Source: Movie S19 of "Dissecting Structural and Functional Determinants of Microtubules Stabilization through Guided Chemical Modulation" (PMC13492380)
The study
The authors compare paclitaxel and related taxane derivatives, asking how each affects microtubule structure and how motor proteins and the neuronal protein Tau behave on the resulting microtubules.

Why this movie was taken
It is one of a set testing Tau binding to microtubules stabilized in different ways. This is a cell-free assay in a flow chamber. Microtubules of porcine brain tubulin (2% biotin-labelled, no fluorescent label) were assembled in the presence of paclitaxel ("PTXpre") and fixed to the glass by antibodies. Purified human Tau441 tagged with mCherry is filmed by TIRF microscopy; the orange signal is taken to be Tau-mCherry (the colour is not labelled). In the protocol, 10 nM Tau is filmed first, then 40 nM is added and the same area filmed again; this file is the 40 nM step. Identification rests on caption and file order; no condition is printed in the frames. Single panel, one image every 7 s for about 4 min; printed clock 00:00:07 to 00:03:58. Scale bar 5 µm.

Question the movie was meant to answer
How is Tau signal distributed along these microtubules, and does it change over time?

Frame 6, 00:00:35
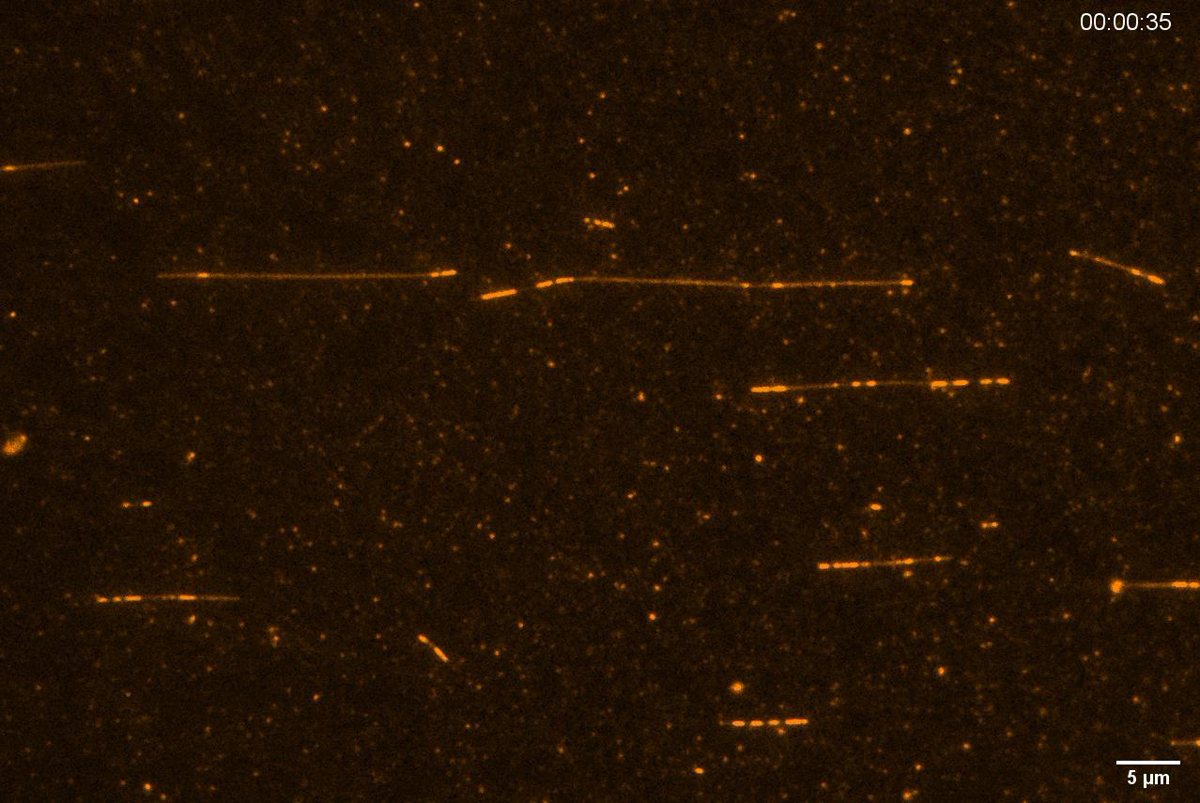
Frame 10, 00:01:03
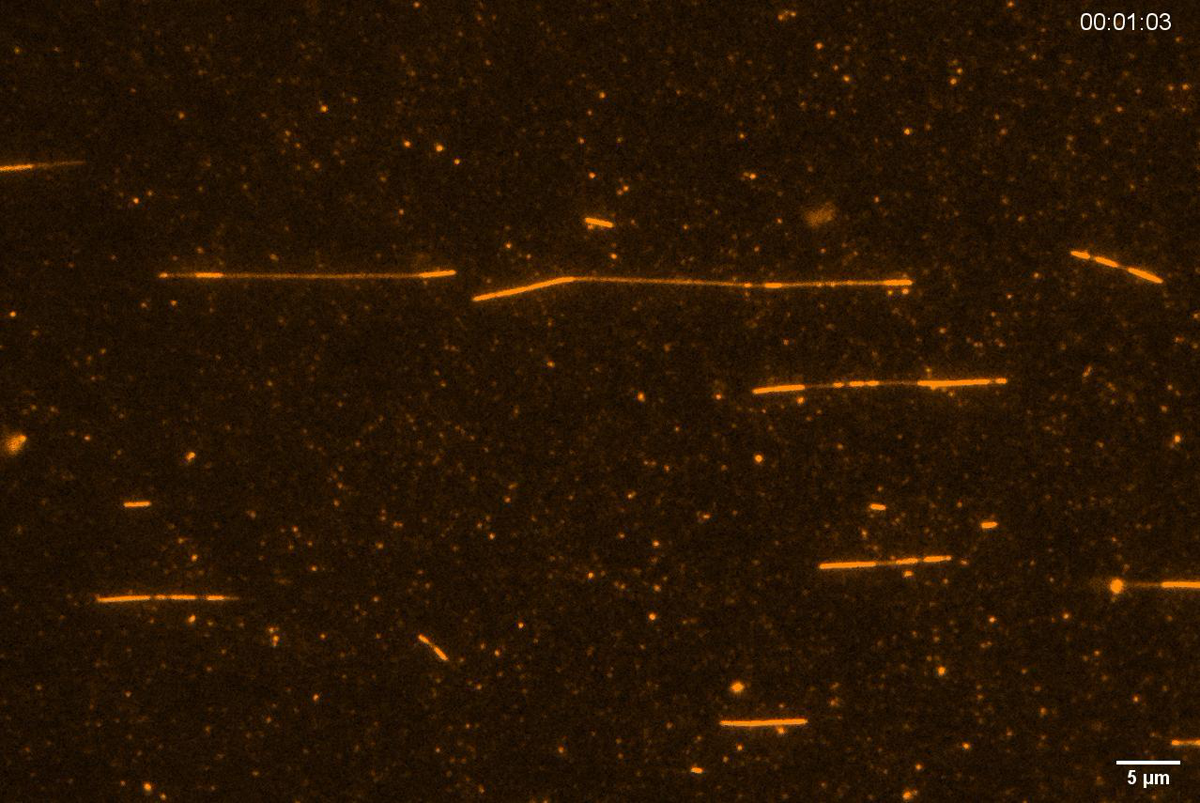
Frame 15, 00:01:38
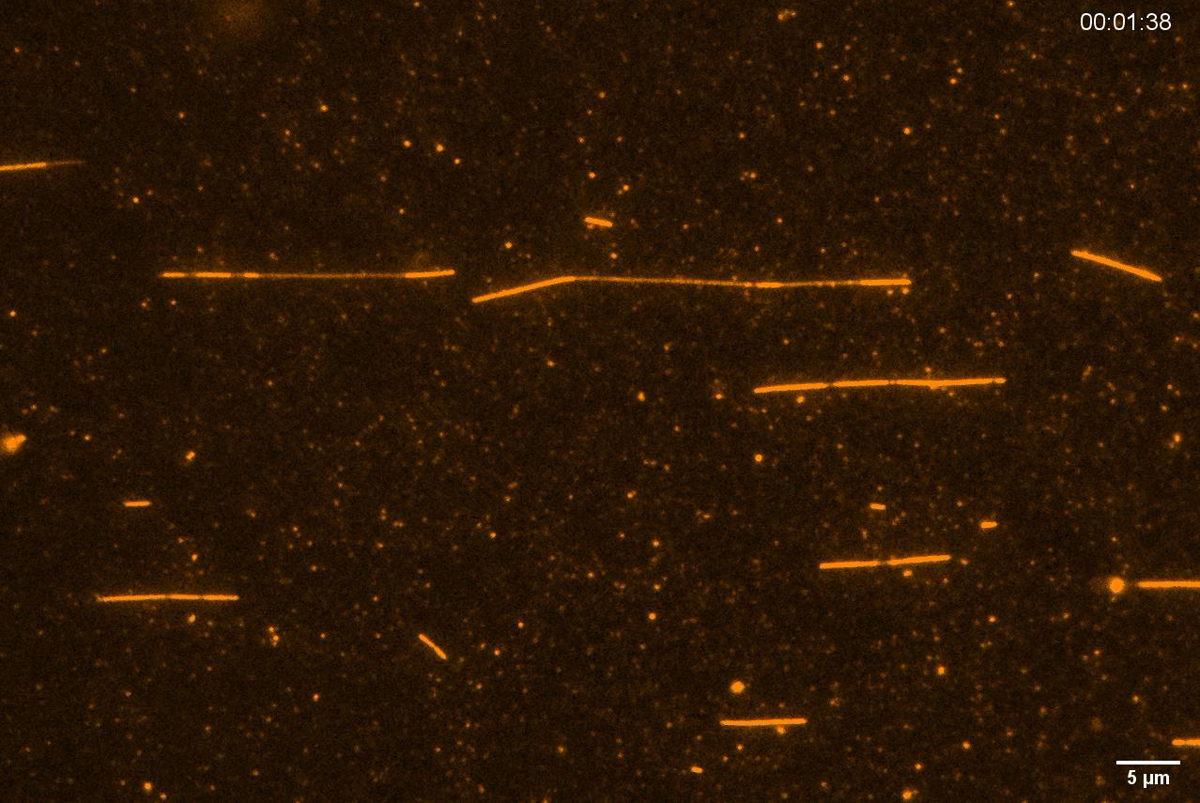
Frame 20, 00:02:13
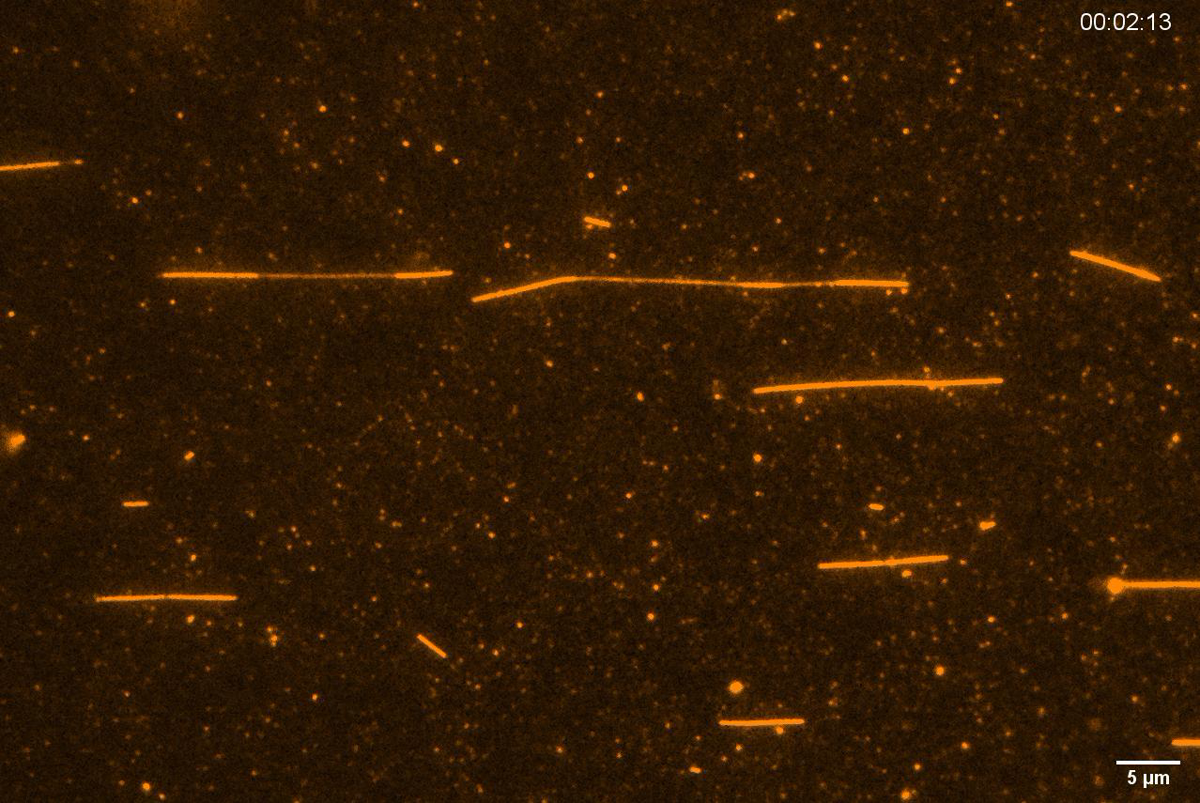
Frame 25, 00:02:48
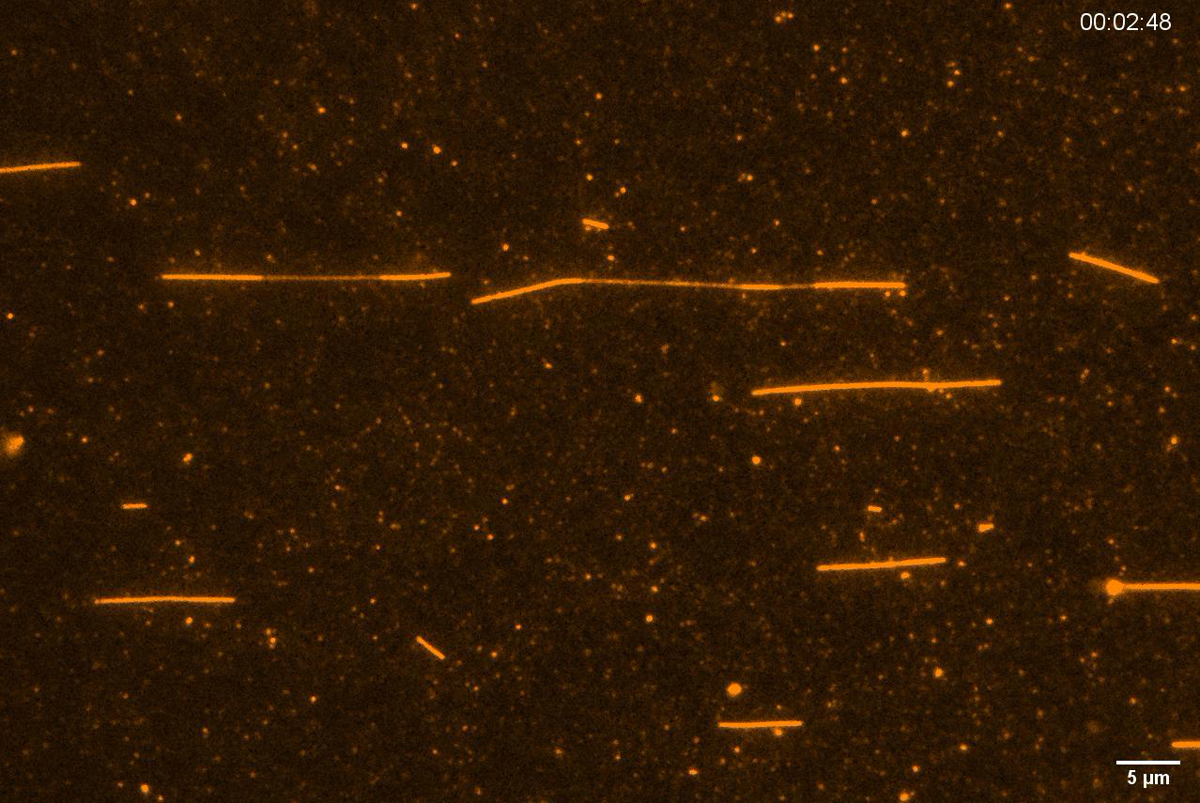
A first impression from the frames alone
Microtubules shorten by about 4-5% as dense Tau covers them, more than lattice compaction should give. Seen: the ends of several microtubules move inward relative to glass spots. The left long one goes from roughly 23.8 to 22.6 µm, the medium one loses about 4-5%, mostly while being covered, and the bent one's right tip retreats by roughly 0.4 µm. Known: Tau envelopes compact the dimer spacing, and the cited change (about 42 to 41 Å per monomer) gives only about 2.5%. The left long microtubule still has about 6 µm of thin layer at the end, so if only dense stretches compact, their local shortening would exceed 5%. Inference: compaction is accompanied by tubulin loss at tips, or the lattice starts unusually expanded, or dim early ends were misjudged.

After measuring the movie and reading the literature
Tau-coated microtubules keep losing length at tips
In two of three fields, drug-stabilized microtubules coated by the brain protein Tau kept getting shorter for minutes while marks along their middle stayed put, so the late shortening looks like loss at the tips rather than the whole filament contracting.

Tau can coat microtubules in dense patches called envelopes, thought to squeeze a paclitaxel-expanded lattice back to its compact spacing. With the paper's values, 4.17 to 4.05 nm per tubulin, a coated filament should shorten by about 3%. The first reader saw 4-5%.

What could not be tested comes first. Only Tau is visible, so loss of tubulin is inferred. There is no Tau-free film, so Tau is not shown to be the cause; drug depletion or ageing would also do.

The shortening itself is seen. Against a rigid glass pattern, 6 of 6 usable microtubules in the main film shortened, 3 of them by 4% or more: the left long one by 4.3%, the medium one by 2.8%. The bent one's tip moved about 0.1 µm, not 0.4. In the second films of this field and another, 22 of 24 ends still moved inward, after the coat was nearly or fully complete.

The marks inside the coat show what kind of shortening this is. In the second films, 11 of 16 profiles passed a test in which an artificial 3% squeeze had to be recovered. In all 7 that had two valid ends and enough loss to tell, the shaft kept its spacing while the whole length fell by 0.5-2.4%. The left long and medium microtubules do this within the main film too. One other filament, d, did contract by 0.9% in one window. The marks could in principle belong to the glass.

Length dependence agrees only in part. Pooled late loss is about 0.2 µm whatever the length, but within the main field it still rises somewhat with length (0.86 +/- 0.35%).

During coating in the main field, loss scaled with length (2.5 +/- 0.6%), as compaction predicts, but this drops to 1.4% without the longest microtubule and the second field does not support it. Compaction plus tip loss is sufficient for the first film; over both films some extra proportional loss is not excluded.

In a third field (labelled S16) 14 coated microtubules lost a median of only 0.05 µm, so the loss is not general. The file labels also conflict: S17/S18 and S19/S20 are field pairs under different captions, the main film looks like the first dose, and S21 shows cells. The drug is therefore uncertain.

The source text and Table S2 (4.17 nm for both paclitaxel preparations) report no length change; article figures could not be viewed. Compaction and taxol displacement are known. The key 2022 paper was unavailable, so novelty is modest. The authors' IRM channel would settle it.

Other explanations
Compaction alone, of about 5%: late in the films 7 of 7 discriminating shafts do not contract while their length falls. Early in the main film, and over the pause, not excluded. About 10% as sole cause.

Misjudged dim early ends: fits scatter before about frame 7 and may inflate early values, but 22 of 24 ends still move inward in the second films, when bright. Under 5% for the whole effect.

Stage drift or magnification: excluded by the glass pattern.

Tau signal lost or bleached only at the tips over an intact lattice: not testable without IRM. The file labelled S16, analysed with a similar edge fit, shows no retreat. About 10%.

Whole-filament sliding: does not explain both ends moving inward. A lattice sliding over glass-fixed marks remains possible.

Slow disassembly unrelated to Tau (drug depletion, age, buffer): untested and at least as likely as a Tau effect. The drug in each field is uncertain, so S16 does not separate Tau from drug.

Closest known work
Nearest opened: PMC13619133. Same: Tau envelopes on taxol microtubules; citing Siahaan 2022, it states that Tau compacts the lattice and can displace taxol. Different: no length or tip measurement in the passages read. Left as new: shafts that hold their spacing while the ends of coated microtubules retreat.

PMC13492380 (source, opened): same movies, no length measurement.
PMC13128492 (opened at search passages): envelopes protect against degradation and shrink only at their boundaries; no matching length result found.
PMC9613621 (Siahaan 2022, the key prior work): not in the open collection, so it may already contain this.
PMC9998277 (abstract only): CAMSAP3 D2 expands the lattice by about 3%, from single-microtubule lengths; opposite direction.
PMC13648680, PMC13228586 (abstracts only): taxol mechanism without Tau.

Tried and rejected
Wide-window end fits hit bounds on c, d and f and on neighbours; c, d, f, E and the bent microtubule were left out of length regressions. For f both ends were valid in the second film and it was used there.
Plain least-squares strain mixed in mismatched windows: A +3.2, C -1.1, D -7.9, e -2.0%; replaced by median slopes with a control. In a check profiles E, F, G, Bleft and g failed the control in the second film and h failed it in the first (-0.48%, unreadable).
Leaving out single long microtubules changes the slopes: second field, first film, +0.9 becomes -2.0% without h; second film +0.12 becomes -1.14%. So slopes are weak evidence and the interior marks carry the argument.
S16: 9 of 14 microtubules had slightly positive loss, one of 0.24 µm; middle half -0.05 to +0.08 µm. Its first script crashed.
S21 was opened as a control and proved to be cells. A labelling shift making S19 a compact-drug film was considered but not proved.

